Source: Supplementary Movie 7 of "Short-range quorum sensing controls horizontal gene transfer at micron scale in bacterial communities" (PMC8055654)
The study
The authors grow Bacillus subtilis (PY79 background) in microfluidic chambers, 100 × 60 × 0.83 µm, where cells form a monolayer. Each chamber opens on one side into a channel of flowing medium. They study quorum sensing, including the RapI-PhrI system of ICEBs1, a mobile DNA element that can move between cells by conjugation.

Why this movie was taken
It follows a coculture of donor cells carrying ICEBs1 and recipient cells lacking it. The donor element has a conB deletion, so it cannot actually transfer. Donors constitutively express BFP (shown in cyan) and recipients RFP (red). YFP (yellow), driven by the xis promoter, reports that a donor has induced conjugation. Three panels show the same chamber: top, BFP and RFP; middle, BFP and YFP; bottom, YFP. The printed clock runs from 0h 0min to 4h 50min. There is no scale bar, but the chamber is 100 µm wide.

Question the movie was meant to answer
Which donor cells turn on the YFP reporter, where are they in the chamber, and how does this change over time?

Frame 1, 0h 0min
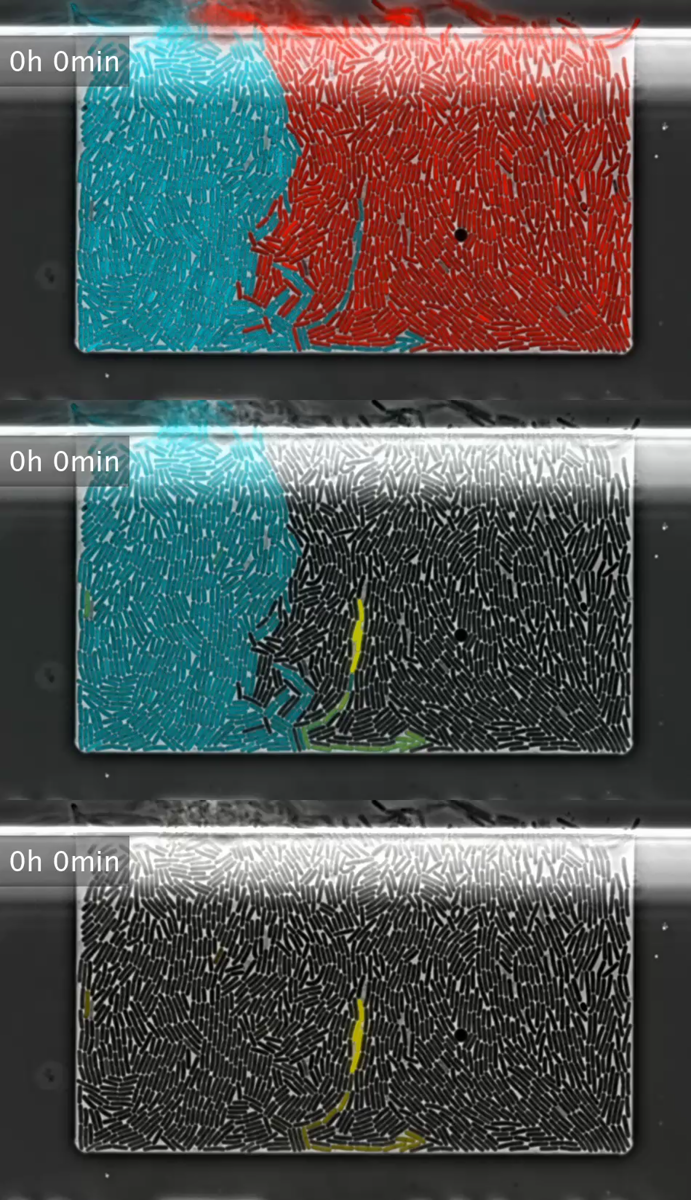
Bacillus subtilis donors and recipients grow here as a packed monolayer. Division pushes surplus cells out of the open side, where flowing medium carries them off. From other work, donors carrying ICEBs1 make RapI, which triggers cleavage of the ImmR repressor and so switches on the xis promoter [PMC9632896]. Donors also secrete PhrI, a peptide that inhibits RapI and acts only over short distances because cells take it up [PMC9578413]. A donor among its own kind should therefore stay off, while one among recipients, which make no PhrI from this element and may take it up, should induce. The experiment asks how locally this census is read. Because conB is deleted, recipients cannot become donors, so neighbourhoods change only through growth and movement.

The chamber is already full, with donors holding roughly one side third and recipients the rest. Nearly the whole donor block is YFP-negative, including most donors along the main border, apart from a few faint cells inside it and at the side wall. Induction is concentrated in thin donor files that run from near the closed back wall into recipient territory, and is strongest in the outer part of a strand flanked by recipients on both sides, about 15–28 µm from that wall. That fits short-range PhrI sensing, though one frame cannot exclude inherited activation within a lineage. The brightest stretch is a chain of ordinary rods, thicker where two lie side by side.

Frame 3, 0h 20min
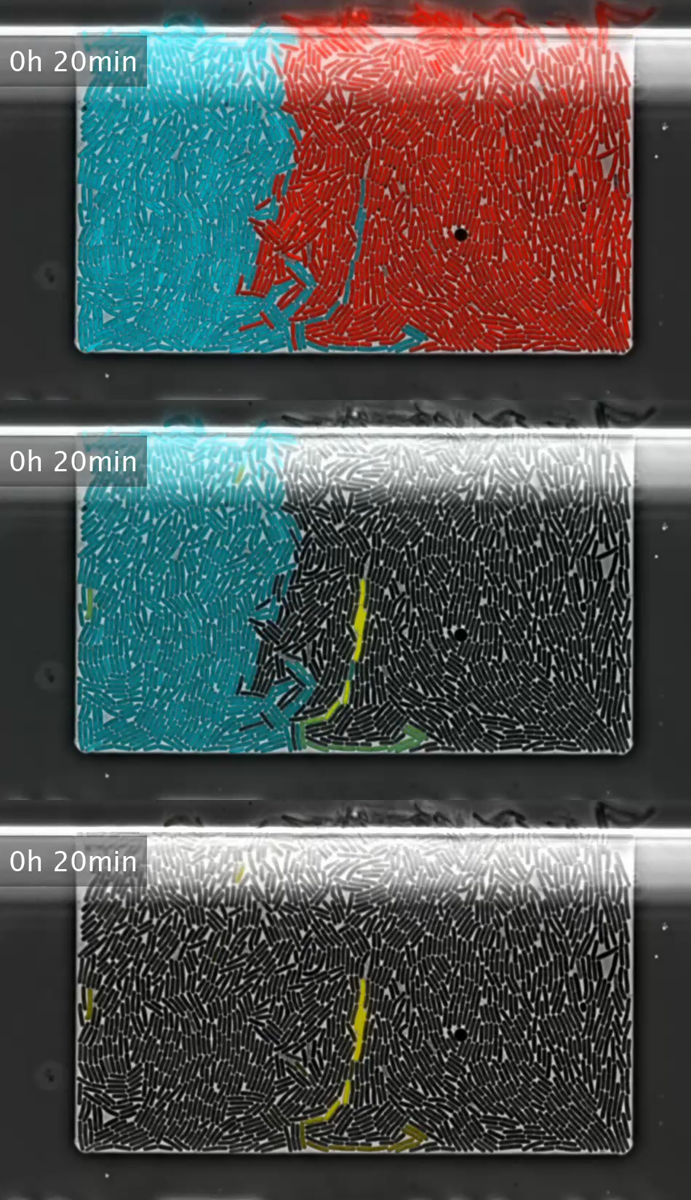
Donors in the recipient-flanked strand are inducing further: xis-driven YFP rises by more than half over 20 minutes in the segment nearer the back wall, while the already bright stretch stays strong. A short donor segment between them remains dim, so similar neighbours do not bring every donor on at once. Differences in RapI level, imported PhrI or induction timing probably matter. The file along the back wall instead loses about 15% of its moderate YFP, roughly what growth alone would dilute, so it is probably making little new reporter. Most donors on the main border remain off, as expected if related donors keep supplying PhrI.

Growth is also moving cells toward the opening. What appears to be one faint YFP-positive donor inside the block travels about 15 µm, speeds up as it nears the exit, because proliferation behind it adds up, and brightens on the way. The strand's outer tip advances about 4 µm, close to the pace of the recipients beside it, so induced donors show no sign of growing more slowly than uninduced cells.

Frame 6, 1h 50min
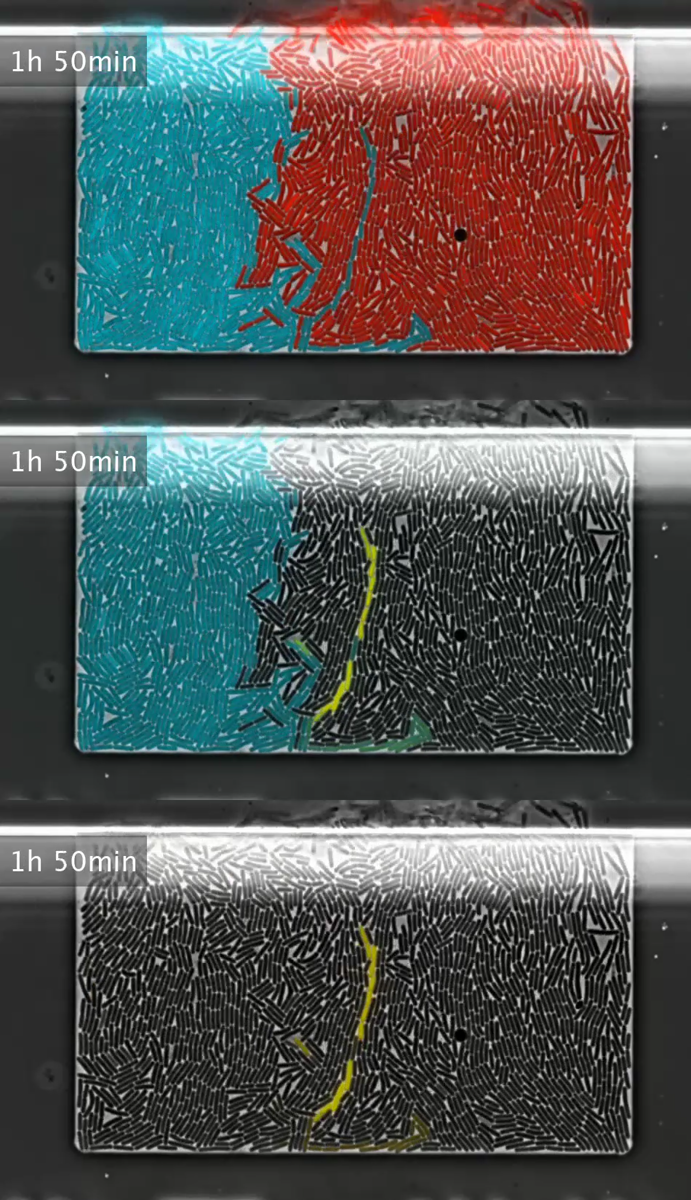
Induction is spreading to another donor with many recipient neighbours: in a small donor pocket at the ragged border, one cell's xis-driven YFP rises from barely detectable to clear. An adjoining donor stays dim, as does the short segment in the strand, so neighbourhood biases the switch without dictating it. The strand's back-wall half has brightened further, consistent with continued low PhrI uptake.

The back-wall file instead loses about a third of its YFP, somewhat faster than growth alone should dilute it. It is a broader donor cluster, so its members may share more PhrI and re-repress xis; simple dilution after an earlier pulse would look similar. The side-wall donor's signal vanishes between the frames labelled 1h 30min and 1h 40min, too fast for dilution, suggesting lysis or displacement.

The strand's tip advances about 9 µm in three equal steps of about 3 µm. The step across the apparent 70-minute jump in the clock is no longer than the others, so the label probably runs an hour fast and this is about 50 minutes.

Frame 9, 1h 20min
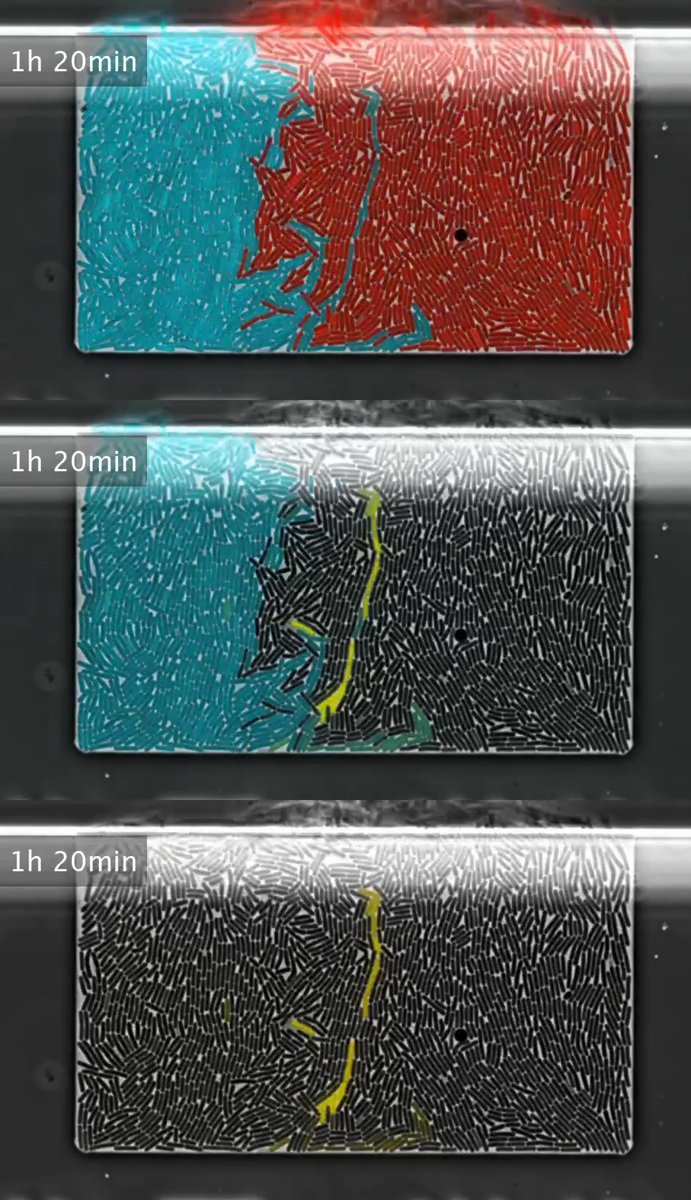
The donor in the recipient-rich border pocket completes its switch: its xis-driven YFP climbs steadily to near the strand's level, while its neighbour remains mostly off. This strengthens the case for low local PhrI permitting induction, with cell-to-cell variation deciding who responds. Two faint donors also brighten among kin, one inside the donor block and one against the back wall, so kin neighbours make induction rare and weak rather than impossible; chance fluctuation in RapI or PhrI is a plausible cause.

The strand now diverges along its length. Its half nearer the back wall stays bright, but the half nearer the opening dims while its tip advances about 7 µm. Recipients still flank it, so growth diluting YFP after peak expression probably explains this better than renewed PhrI exposure, although haze near the opening may affect the tip. The short donor segment between them stays dim.

The clock now runs from 1h 0min, so the earlier 1h 30–50min labels were almost certainly 0h 30–50min.

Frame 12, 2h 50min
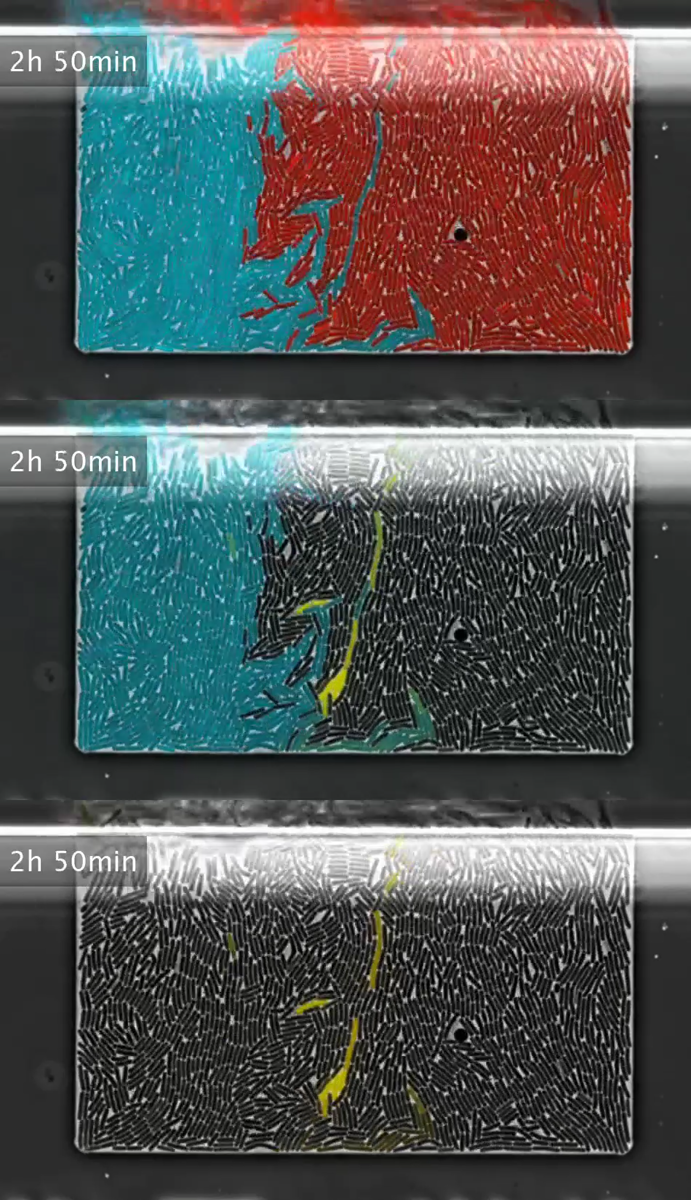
Growth is exporting induced donors while strong induction recruits no new ones. In the strand's outer half, recipients wedge between donors as the flow accelerates toward the opening, splitting off YFP-positive pieces that reach the mouth. Donors nearest the back wall hold their place, so they can keep renewing the strand.

The strand's back-wall half lengthens by roughly 3 µm with its base nearly fixed. Its base stays bright, so continued xis expression probably offsets dilution there, while its outer rods begin to dim. The short segment also lengthens yet stays dim despite recipient flanks, so its off state lasts through growth. The pocket donor lengthens and swings round but stays on beside its dim neighbour. The back-wall cluster's base keeps fading, but its narrow tip, poking out among recipients, starts to brighten, a local rise that dilution cannot produce. Inside the donor block, the faint donor gains some YFP while drifting about 12 µm outward, without recruiting neighbours. The faint donor at the back wall disappears between two frames, suggesting lysis.

The 2h labels probably repeat the earlier clock error, making this about 30 minutes.

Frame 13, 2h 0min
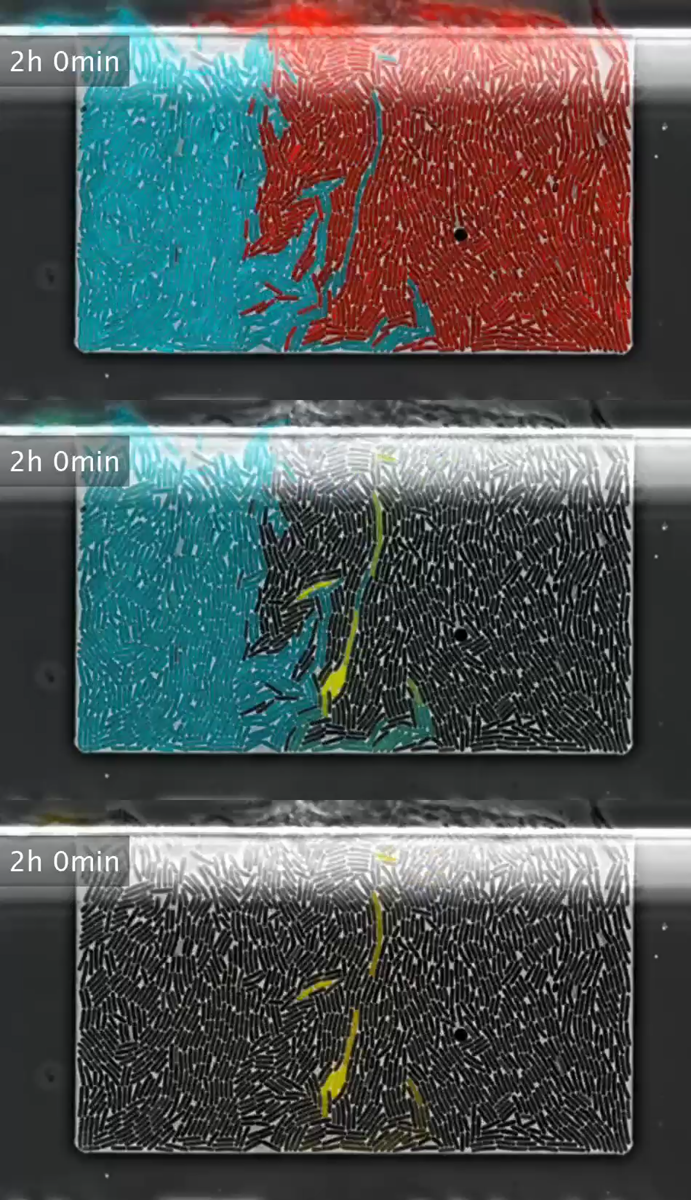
Growth keeps carrying donors outward while a second site of weak induction emerges. The narrow tip of the back-wall cluster, where most neighbours within a few micrometres are recipients, now carries roughly twice its YFP of half an hour earlier, while its broad, donor-rich base is almost off. One small lineage thus differs along its length as local PhrI control predicts.

Displacement over this step rises with distance from the back wall, from almost none at the strand's base to about 2 µm midway and 3–4 µm at the outer tip, as expected if cells grow throughout the monolayer. That implies a doubling time of very roughly 1.5 hours. The strand's back-wall half lengthens in step, so induced donors are growing too. A YFP-positive donor piece near the mouth turns crosswise as it is pushed outward.

The strand's base stays bright, its outer rods and outer half dim slightly, and the short segment and pocket neighbour remain off, so their states outlast local movement. Within the donor block, the faint donor's signal is gone, too abruptly for dilution. Lysis or a shift out of focus is more likely than PhrI shutting xis off, because existing YFP would persist.

The clock falling back to 2h 0min confirms the previous label meant 1h 50min.

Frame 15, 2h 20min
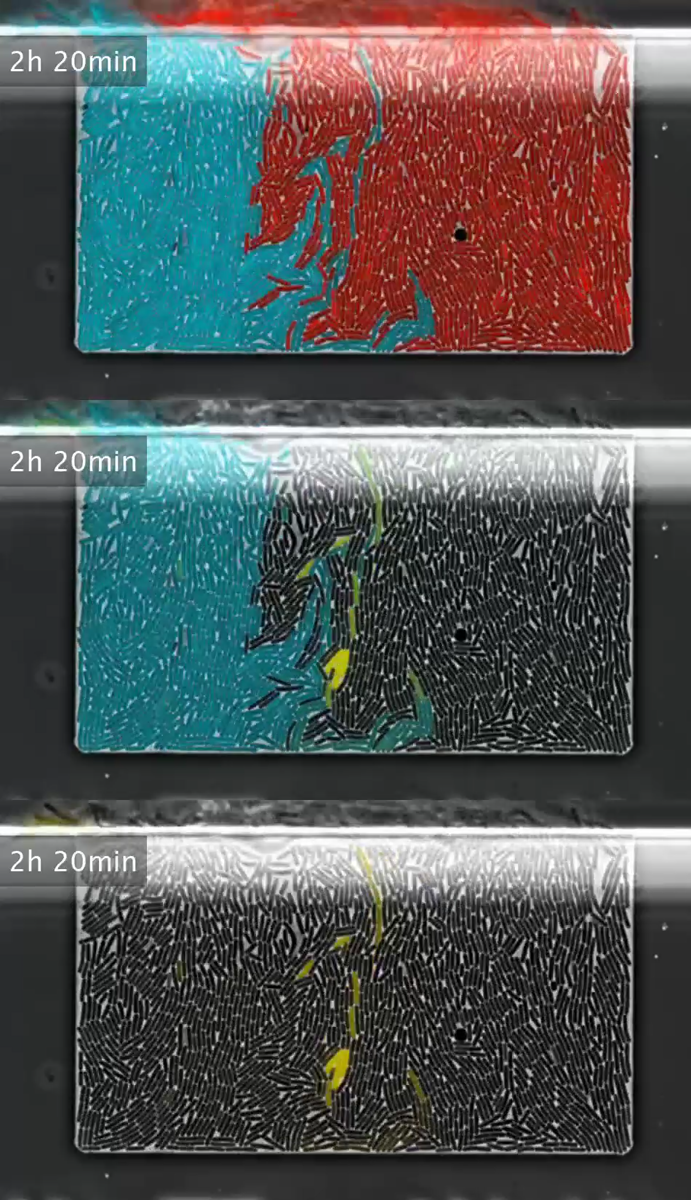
The induced lineage is now splitting into cells that keep expressing xis and cells that mostly carry inherited YFP. The strand's back-wall half lengthens by about 5 µm and breaks into separate rods. Its outer rods dim while the broad clump at its base stays bright and widens as donors come to lie side by side. Recipient number does not explain this: the dimming rods sit among more recipients than the clump, which has donors for company and only about one recipient cell between it and the donor block. Lasting differences in expression between sub-lineages, with growth diluting older YFP in the rods, fit better. The rearmost donor of the strand, just behind the clump, also dims.

The pocket donor separates into two YFP-positive pieces, apparently daughters keeping the induced state or at least its reporter, both somewhat dimmer. Adjoining donors stay off even as the pocket is carried close to the strand, so contact with induced kin does not recruit them. The back-wall cluster's tip holds its weak signal.

The strand's outer half moves about 7 µm to the mouth, and the crosswise piece there is washed out. A different faint YFP-positive donor appears inside the donor block, isolated again, consistent with rare, weak escape from PhrI.

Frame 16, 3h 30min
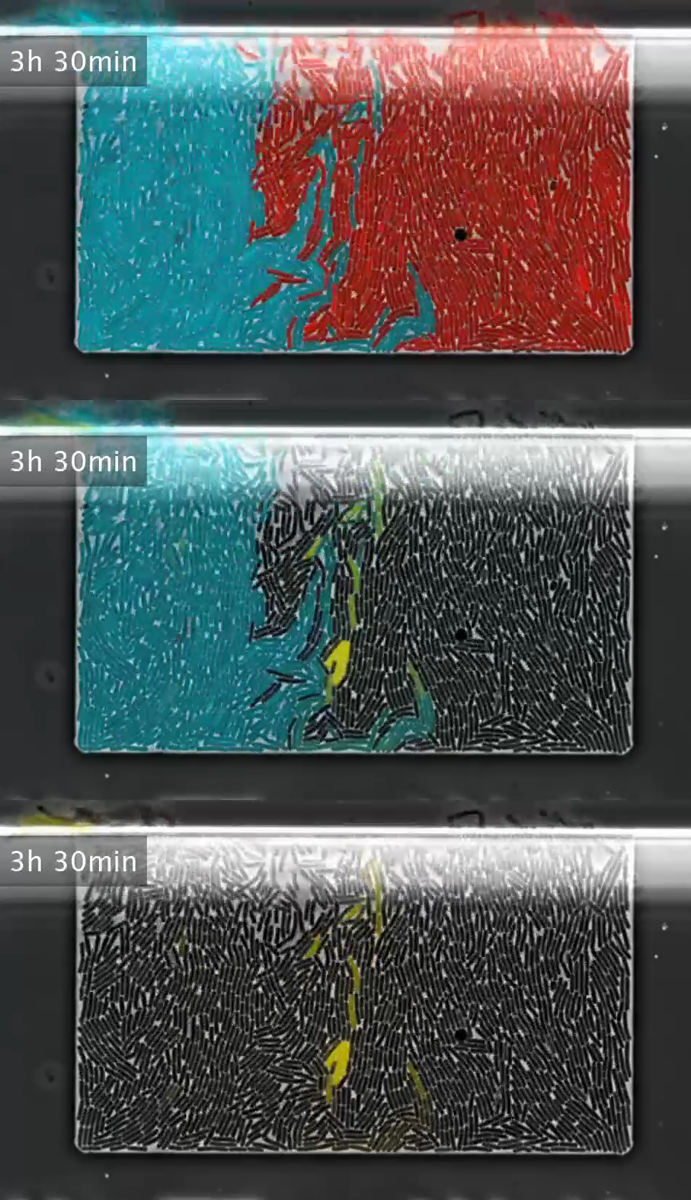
The induced lineage grows and moves outward without recruiting new donors. Nearest the back wall, the strand's base clump barely moves and remains by far the brightest, so its donors probably still express xis, even though they have fewer recipient neighbours than the rods beyond them. The separate rods just outward of it keep their YFP, and each lengthens by roughly a tenth while their leading end advances about 3 µm. That suits 10 minutes of growth, so this label most likely repeats the clock error and means 2h 30min.

The two pocket pieces move out 4–6 µm. The leading one reaches the strand's outer half, and both it and that half look dimmer, consistent with growth diluting older YFP, though haze at the mouth may contribute. Donors beside them stay off despite closer contact with induced kin, again arguing against recruitment by touch.

The back-wall cluster's base is almost off while its tip keeps weak YFP. Within the donor block, the lone faint donor is carried about 4–5 µm outward without brightening, consistent with kin PhrI limiting induction.

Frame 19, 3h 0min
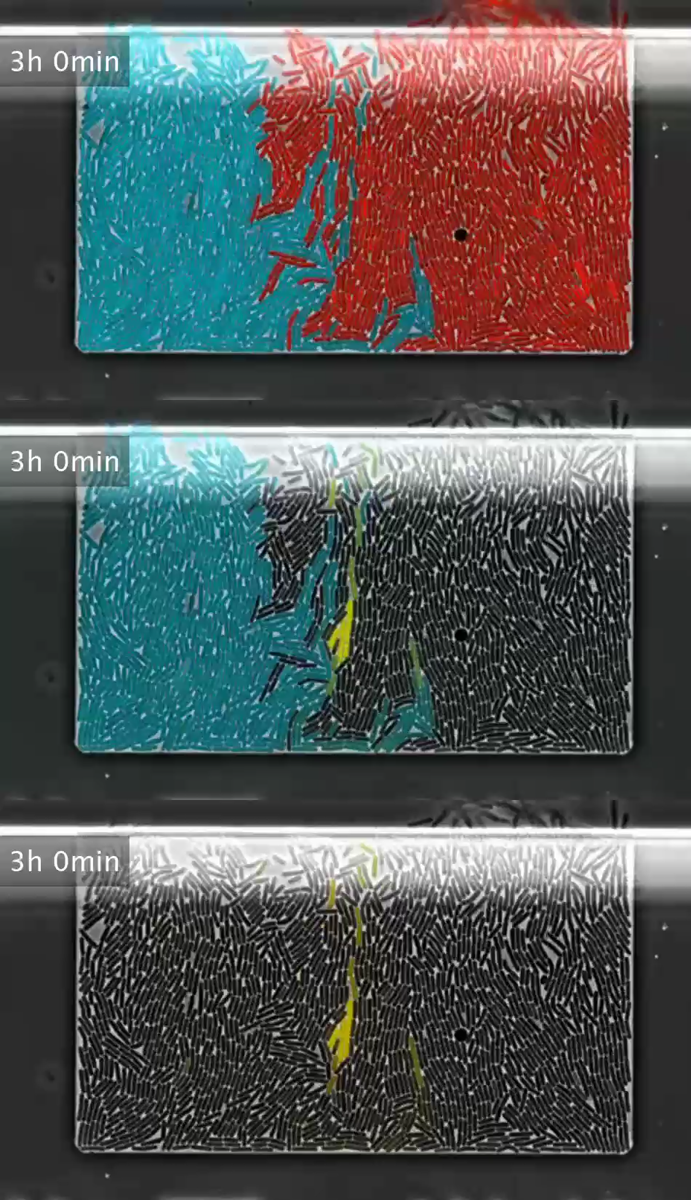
The strand now works like a slowly moving source of induced donors: growth turns its base clump into a column that moves out along the edge of recipient territory. Over 30 minutes the clump stretches from about 8 to 11 µm, its leading end advances 7–8 µm, and its rear shifts about 4 µm. It stays bright throughout, so its growing donors almost certainly keep expressing xis, although its signal lies near the display ceiling and modest dilution could be hidden. The single donor behind it fades by about a third, as dilution alone would do, so it has probably stopped. Rods farther out are dimmer too. Most of the old outer half and the leading pocket piece have been carried to the mouth; the trailing piece follows.

Only about one recipient cell separates the clump's flank from uninduced donors, and its rear touches them. That sharp on-off contrast suggests a maintained or inherited state as well as low PhrI.

Where the back-wall cluster narrows to a file between recipients, its tip advances about 5 µm and keeps YFP despite growth, while the broader base is almost off, fitting local PhrI control. The block's lone faint donor is lost from view, and no clearly induced donor replaces it.

The clock confirms that 3h 30min meant 2h 30min.

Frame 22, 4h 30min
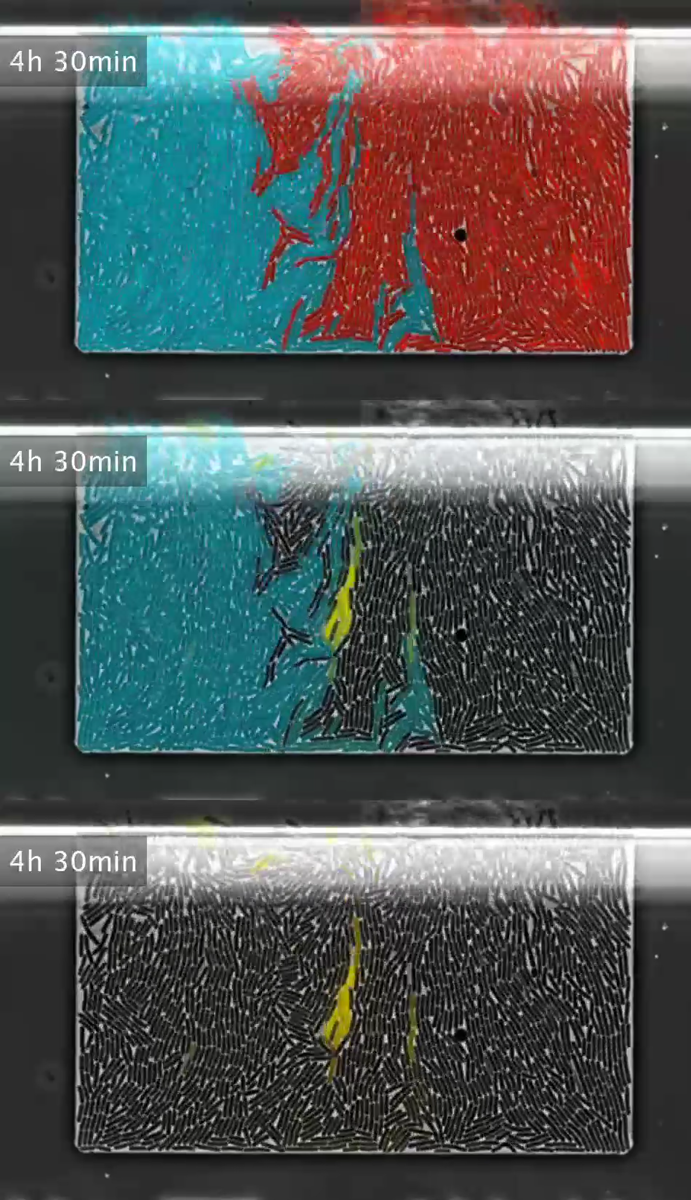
The file from the back-wall cluster is drawn out into a second line of weakly induced donors. It is one to two cells wide between recipients, and its tip advances about 7–8 µm. YFP stays nearly level along the line although growth should have diluted it by about a fifth, while the broad base is almost off. Low but continuing xis expression fits, as expected if donors take up less PhrI when they lose kin neighbours.

The main strand's clump stays bright; its rear moves out about 5 µm and its front about 6 µm. The donor behind it is still much dimmer, so the lineage may eventually be flushed out. A recipient stays wedged between the clump's arms without YFP, as it must without the element. Of the outer rods, only dim ones next to the clump remain.

One very faint donor persists deep in the block, another rare, weak escape. Near the mouth, a YFP-positive donor among the block's outermost cells is gaining signal where recipients have wedged in, but its origin and the haze make this uncertain. The motion suits 30 minutes, so this is probably 3h 30min.

